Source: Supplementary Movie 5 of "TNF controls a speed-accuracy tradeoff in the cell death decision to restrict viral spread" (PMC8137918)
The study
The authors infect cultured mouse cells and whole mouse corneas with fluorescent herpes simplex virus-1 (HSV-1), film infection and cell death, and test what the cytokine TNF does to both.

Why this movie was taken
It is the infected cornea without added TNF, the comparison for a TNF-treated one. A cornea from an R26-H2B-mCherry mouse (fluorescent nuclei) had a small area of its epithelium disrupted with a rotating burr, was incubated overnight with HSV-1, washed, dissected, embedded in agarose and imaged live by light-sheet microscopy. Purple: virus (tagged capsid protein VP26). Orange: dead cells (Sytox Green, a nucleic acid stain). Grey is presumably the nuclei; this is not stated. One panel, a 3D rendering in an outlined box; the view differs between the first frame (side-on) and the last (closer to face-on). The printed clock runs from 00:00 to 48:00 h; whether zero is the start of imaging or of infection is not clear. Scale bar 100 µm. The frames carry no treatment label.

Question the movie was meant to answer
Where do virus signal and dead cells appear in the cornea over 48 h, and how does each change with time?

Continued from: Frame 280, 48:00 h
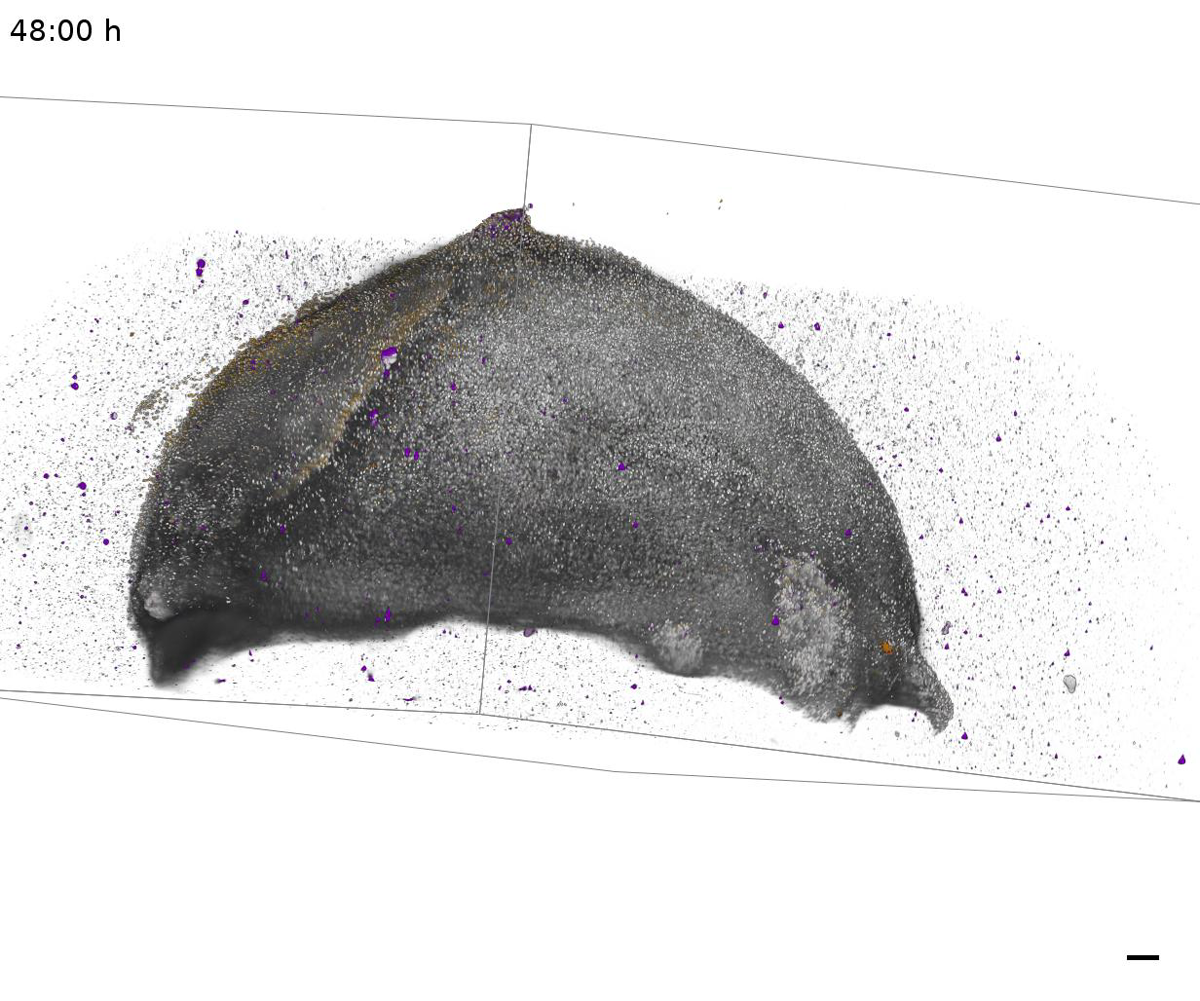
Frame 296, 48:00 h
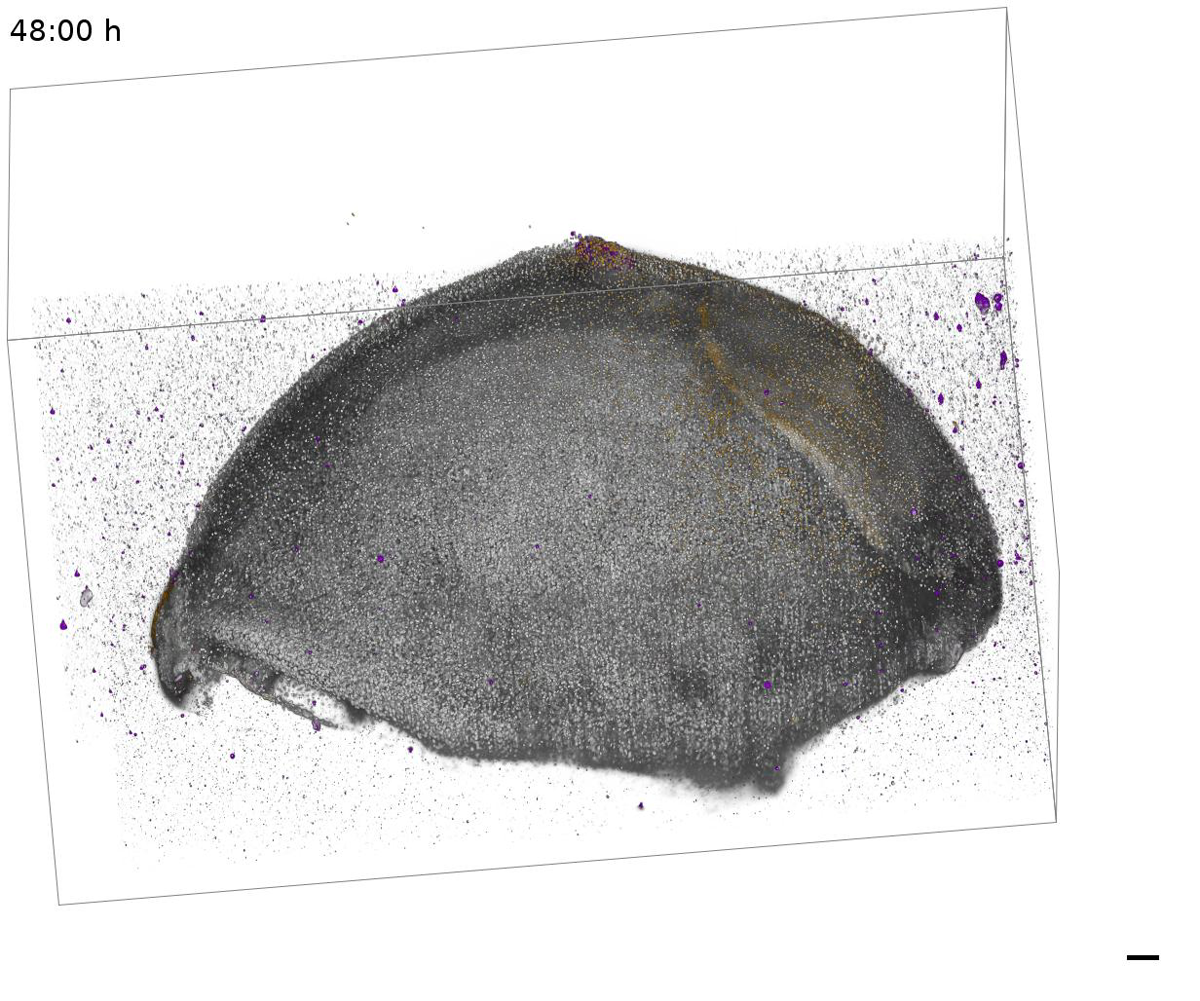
The cornea is still at 48:00 h and is only being turned and tilted, so neither HSV-1 nor cell death has advanced. The turn brings round a broad flank of densely packed, almost entirely Sytox-negative nuclei with only isolated VP26 spots. Much of the epithelium has therefore kept its membranes intact, and no second large focus of capsid production appears in it. Seen from slightly above, the apical mound mixes VP26-positive and Sytox-positive cells, as expected where producers and their corpses lie together.

One correction: the floor of the hollow is not uniformly poor in dead cells. Sytox-positive cells pepper its part nearer the apex and extend past one border into neighbouring epithelium, but become scarce toward the rim. This gradient fits damage extending from the burr site, or death signals from the infected mound, although the low VP26 argues against local productive infection. The largest VP26-channel bodies stand clear of the surface, confirming that they are not infected epithelium in place.

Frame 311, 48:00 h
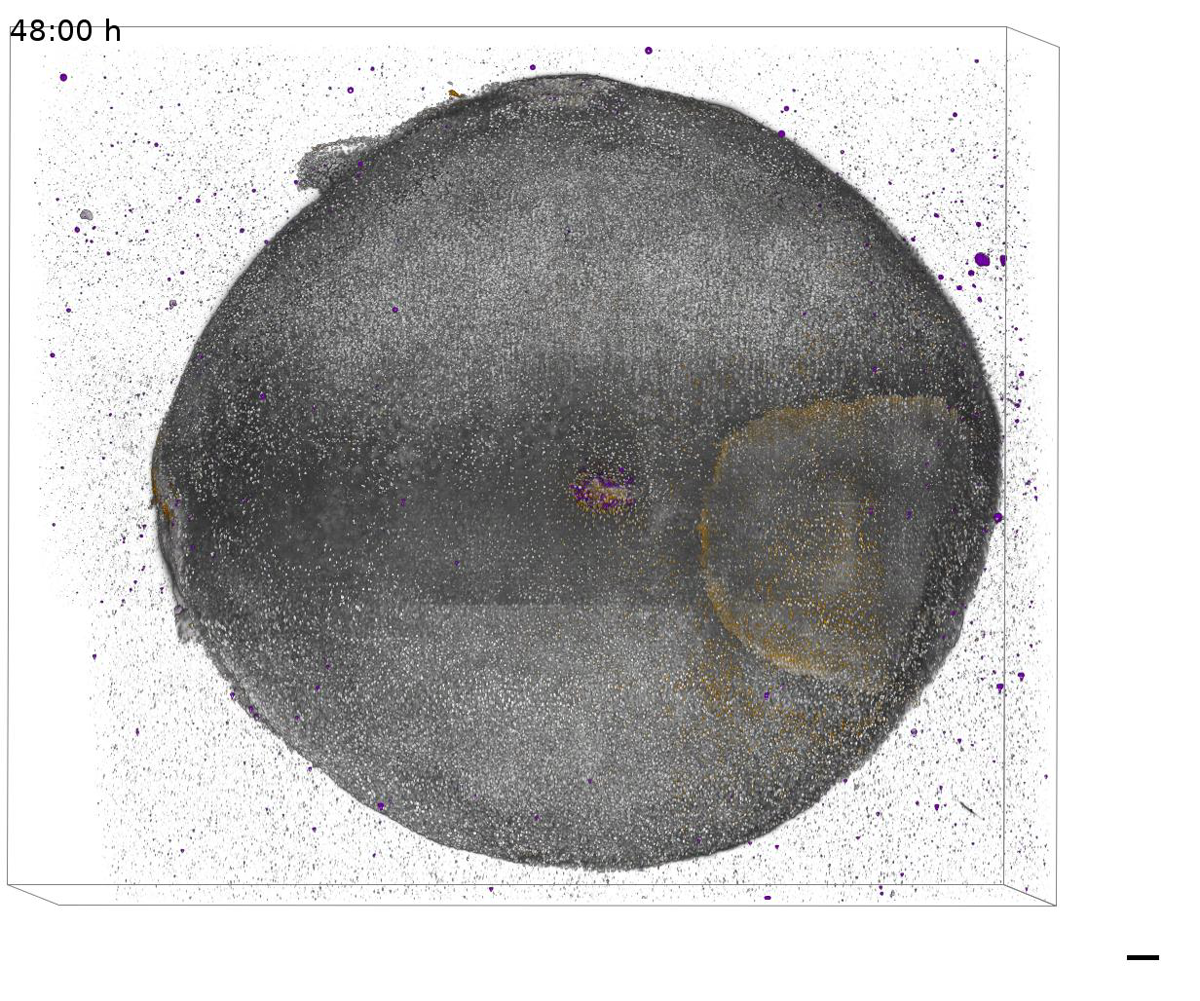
The cornea is still at 48:00 h and is only being tilted until its apex faces us, so neither HSV-1 nor cell death has advanced. Seen from above, the infection is a compact oval, about 200 by 150 µm, near the centre of a cap 2.6 mm across. VP26-positive cells lie mostly around its margin, with paler, Sytox-rich material between them. This supports the idea that a spent core is surrounded by later producers. Sytox-positive cells without strong VP26 form a loose halo around it. The straight-edged darker band across the apex is probably an imaging effect, not lost nuclei.

One correction: the hollow is roughly 800 µm across, and its two borders join in one rounded ridge, about 300 µm from the focus. That outline, and the crease already present on this flank at 00:00 h, favour a dimple, perhaps buckled after intraocular pressure was lost, whose strained rim has since filled with dying cells. A broad abrasion of the same flank remains possible. Its deaths spread unevenly across the floor and beyond one border, without a VP26 focus.

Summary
The corneal epithelium is a layered barrier, and the burr probably opened it to HSV-1. At 00:00 h dead cells occupied a 300-400 µm apical patch, with a VP26-positive cluster only about 30 µm across. Dead cells in the section rose from about 60 to 160 in the first 6 h, mostly outside this cluster. By 8-10 h its core was strongly VP26-positive but almost Sytox-free, and overlap built from about 12-13 h, so infected cells probably made capsids for hours before their membranes failed. The focus measured about 120 × 160 µm at 19:30 h and at least 230 × 280 µm at 39:00 h, in section. It stayed continuous, which favours passage between neighbours. Dead cells filled much of the core by 26 h. Bright VP26 covered most area at about 30 h, then fell by about nine-tenths by 45 h, while the dim outline still crept along the epithelium. Loss from lysed cells and fewer new producers probably explain this. At 48:00 h a mound of mixed corpses and VP26-positive cells stood about 200 µm wide in rendering, whose different display prevents direct size comparison. Most other epithelium remained Sytox-negative.

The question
VP26 appears mainly in one apical epithelial focus. Its outline grows through the followed period, but its bright signal peaks near 30 h and then fades. Dead cells are already at the apex at 00:00 h, increase around it by 6 h and along the followed flank until about 20 h, then level off there. They fill the focus from about 13 h and dominate its centre by 48:00 h. A dented flank also gains a rim of dead cells without strong VP26. The movie answers location and order clearly, but amounts only roughly, because display, focal depth and section position can change. The 00:00 h close-ups, the sections up to 46:30 h and the final 48:00 h views show this. In the TNF-treated partner movie bright VP26 stayed several times smaller, peaked at about 24 h and had almost vanished by 46 h. One cornea of each kind cannot establish TNF's effect, and Sytox cannot identify the cause of death.

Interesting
First, the focus grew fastest along the epithelium at one end, its inner border slowed late, and no stromal focus appeared. In pig corneal explants HSV-1 also stayed within the epithelium (PMC12068712). Basal cells or the basement membrane may resist infection, or deep signal may be lost. I am fairly sure of the pattern, not the cause. Clearing and sectioning corneas, staining an immediate-early viral protein and laminin, would test it.

Second, a rounded, strongly VP26-positive cell or clump appeared beside the focus at about 41 h, and more sat on and beside the mound at 48:00 h. They may be shedding, either removing virus or carrying it elsewhere. Their presence is clear; their fate is not. Tracking membrane-labelled cells and titrating virus from shed cells would help.

Third, an 800 µm hollow at 48:00 h had Sytox-positive borders with little VP26. A creased, flattened flank sprinkled with dead cells was already there at 00:00 h, so the dent probably came before viral growth. The TNF-treated cornea ended with similar ridges of dead cells and very little VP26, which also favours buckling or handling over infection. The cause is still uncertain. Mock-infected corneas, with and without burring or pressure support, would separate these.

